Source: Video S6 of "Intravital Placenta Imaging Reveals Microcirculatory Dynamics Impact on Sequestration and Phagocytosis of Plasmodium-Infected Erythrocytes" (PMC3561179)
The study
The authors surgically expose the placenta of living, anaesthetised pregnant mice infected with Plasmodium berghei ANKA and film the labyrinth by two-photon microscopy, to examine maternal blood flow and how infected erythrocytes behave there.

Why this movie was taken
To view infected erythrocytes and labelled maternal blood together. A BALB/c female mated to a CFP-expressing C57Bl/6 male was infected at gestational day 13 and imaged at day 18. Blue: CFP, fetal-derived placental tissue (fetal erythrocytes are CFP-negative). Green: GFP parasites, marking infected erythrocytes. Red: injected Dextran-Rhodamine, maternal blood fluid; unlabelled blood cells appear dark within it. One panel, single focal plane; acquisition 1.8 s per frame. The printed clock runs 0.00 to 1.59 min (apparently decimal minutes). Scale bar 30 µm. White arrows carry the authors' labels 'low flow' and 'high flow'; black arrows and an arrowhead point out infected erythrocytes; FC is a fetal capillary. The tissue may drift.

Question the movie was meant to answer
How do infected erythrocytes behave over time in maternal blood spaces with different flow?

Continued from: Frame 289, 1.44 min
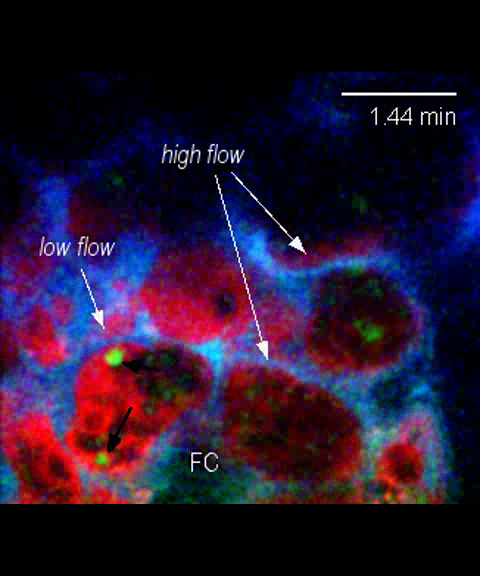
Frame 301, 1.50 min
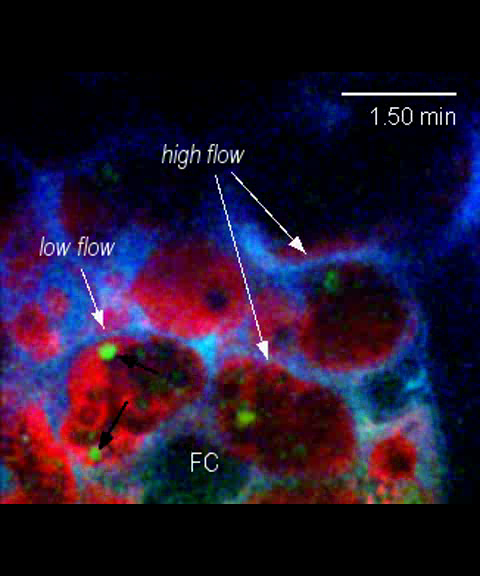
The low-flow blood shows an earlier arrangement again, with both infected erythrocytes still at their walls. By 1.47 min the middle of the plasma dims beside the large dark cluster, and by 1.50 the darker region reaches closer to the bright marginal cell. This looks like packed cells creeping, but the pattern at 1.50 closely resembles that at 1.08-1.11, including the ring-shaped dark cell and the cell beside the second infected one, and the fetal capillary's outline returns with it. A change of depth through nearly motionless blood explains this better than flow, so it does not favour adhesion of the pair.

The high-flow spaces still turn over. In the darker one, the mid-lumen cell of 1.44 is gone by 1.47, when GFP lies near the wall away from the central lumen, where a fainter spot already lay at 1.44. By 1.50 GFP is about 8 µm along that wall. This could be one cell sliding or rolling, or several in turn. In the central lumen, a bright infected cell appears on the partition side only at 1.50.

Across the septum, dark patches change again by 1.50 and no cell keeps its place.

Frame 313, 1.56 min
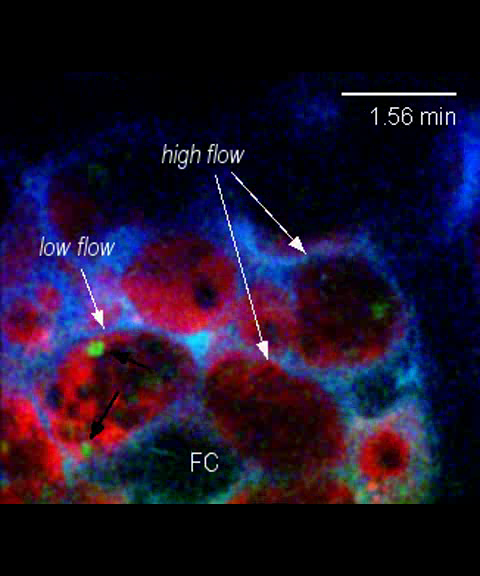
Both infected erythrocytes in the low-flow space keep their wall positions while the high-flow spaces clear theirs. In the central lumen, the GFP-positive cell on the partition side is gone by 1.53 min, when a compact one lies about 8 µm deeper. That too is gone by 1.56, leaving an even, dim haze that fits a fast, cell-rich stream. The two spots could be one cell crossing or two in turn. In the darker space, the wall-side infected cell disappears by 1.53, and GFP appears near a different wall at 1.56, so contact there again looks brief.

In the low-flow space, plasma becomes patchier at 1.56 and dark cells appear along the margin. The bright infected cell also turns ring-like and the capillary's strand returns, so the section is again changing depth. The resulting pattern closely resembles that at 0.99, more than 30 s earlier. Uninfected cells have therefore scarcely moved over this time, and weak local flow can account for the infected pair staying. Across the septum, by contrast, plasma and dark patches are rearranged again.

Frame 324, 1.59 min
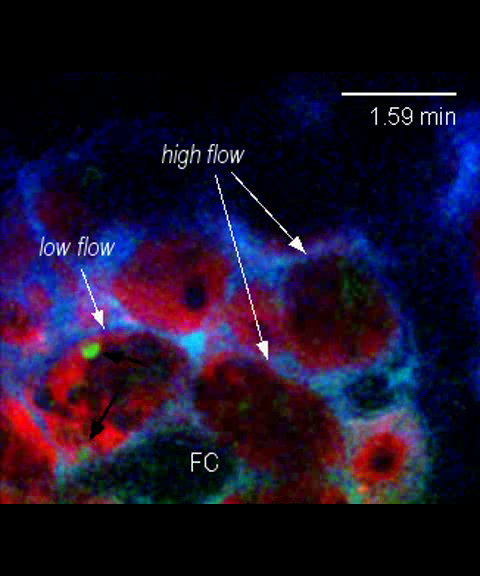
The movie ends with the same contrast: infected erythrocytes stay longest where blood is slow, and pass on where it exchanges quickly. In the low-flow space, the bright GFP-positive cell has kept its wall position for about 95 s overall. Its ring becomes compact again, while the second cell turns dim and diffuse against the opposite wall, more likely leaving focus than detaching. The dark cells between them look rearranged, but the pattern is now close to that at 0.93, so the section is passing back through nearly static blood.

In the darker high-flow space, the wall-side infected cell is gone within one acquisition, and a faint GFP streak lies deeper in the lumen, probably a moving cell smeared by the scan. In the central lumen, a small plasma patch returns beside the partition. The side pocket shows no clear infected cell, although the walls look much as they did around 0.99, when one was plain there. That cell may have left, so its long stay need not have been permanent.

Low flow therefore clearly goes with long residence, for uninfected as well as infected cells, and it brings some infected cells into lasting contact with trophoblast. Adhesion may add to this, but the movie cannot separate the two.

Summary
Maternal blood flows through labyrinth sinusoids lined by CFP-positive fetal trophoblast, with fetal capillaries just across that barrier. Dextran stays largely out of the fetal capillary, so the tracer barrier appears to hold.

Flow differs sharply between neighbouring spaces. In the low-flow one, the bright infected erythrocyte keeps its wall position from 0.00 to 1.59 min. A second lies against the opposite margin at 0.00-0.15 and is found there again from 0.96 to 1.59; in between, the section lies at another depth and shows a different infected cell held about 5 µm from the wall, with plasma between. Uninfected cells are just as static: as the section moves down and back, the arrangement at 0.99-1.14 returns in reverse order at 1.44-1.56. The plasma opening at 1.14-1.20 is therefore mainly a depth effect.

In the high-flow spaces, blood and infected cells mostly exchange within seconds. One infected cell or pair creeps about 6 µm along a wall from 0.93 to 1.05 and is gone by 1.08. From 1.17 to 1.29, another edges through the partition toward the low-flow space.

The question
Partly. Infected erythrocytes stay about 95 s in low flow (bright cell at 0.00, 0.69, 0.96, 1.32 and 1.59) and usually only seconds in high flow. The wall-side cell at 0.96, gone by 1.08, shows that contact there can be brief and mobile. A pocket beside the darker high-flow space held one infected cell until it faded by 1.14; it was not clearly seen again when a similar depth returned, and the pocket may be sheltered.

The movie clearly links slow flow to long residence. It does not show that parasites cause adhesion: uninfected cells in the low-flow space hold their places too, and one infected cell is held without visible wall contact. In the authors' movie of an uninfected placenta (Video S5), some unlabelled bodies also keep their places for about 5 min while nearby channels turn over, so local stasis does not need infection. P. berghei also lacks VAR2CSA, the P. falciparum ligand for placental adhesion (PMC4077027), though other ligands are possible. High-flow cells cannot be tracked reliably at 1.8 s in one plane.

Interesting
1. The central high-flow space is plasma-rich at 0.00 but cell-rich from 0.60 and still at 1.32, although the surrounding anatomy at 1.32 looks similar to the start. Its dextran signal falls to about a third. Its cell content probably fluctuates, perhaps through uneven branching or intermittent upstream flow. Moderately sure. Fast line scans with labelled erythrocytes, in infected and uninfected dams, would test this.

2. The infected erythrocyte in the partition moved one way for several acquisitions. Maternal spaces may connect through narrow gaps, letting infected cells enter sluggish regions and reach more trophoblast. Low to moderate confidence, because it appeared as the section shifted and no opening or exit was resolved. Rapid z-stacks and three-dimensional electron microscopy could find one.

3. A dark, GFP-negative body about 5-7 µm wide lies near the wall of the maternal space above the low-flow one throughout the movie, changing size with depth. It could be a retained uninfected cell, a leukocyte or a tissue projection. Moderately sure it is the same structure, unsure what it is. Leukocyte and erythrocyte labels, with z-stacks, would identify it.

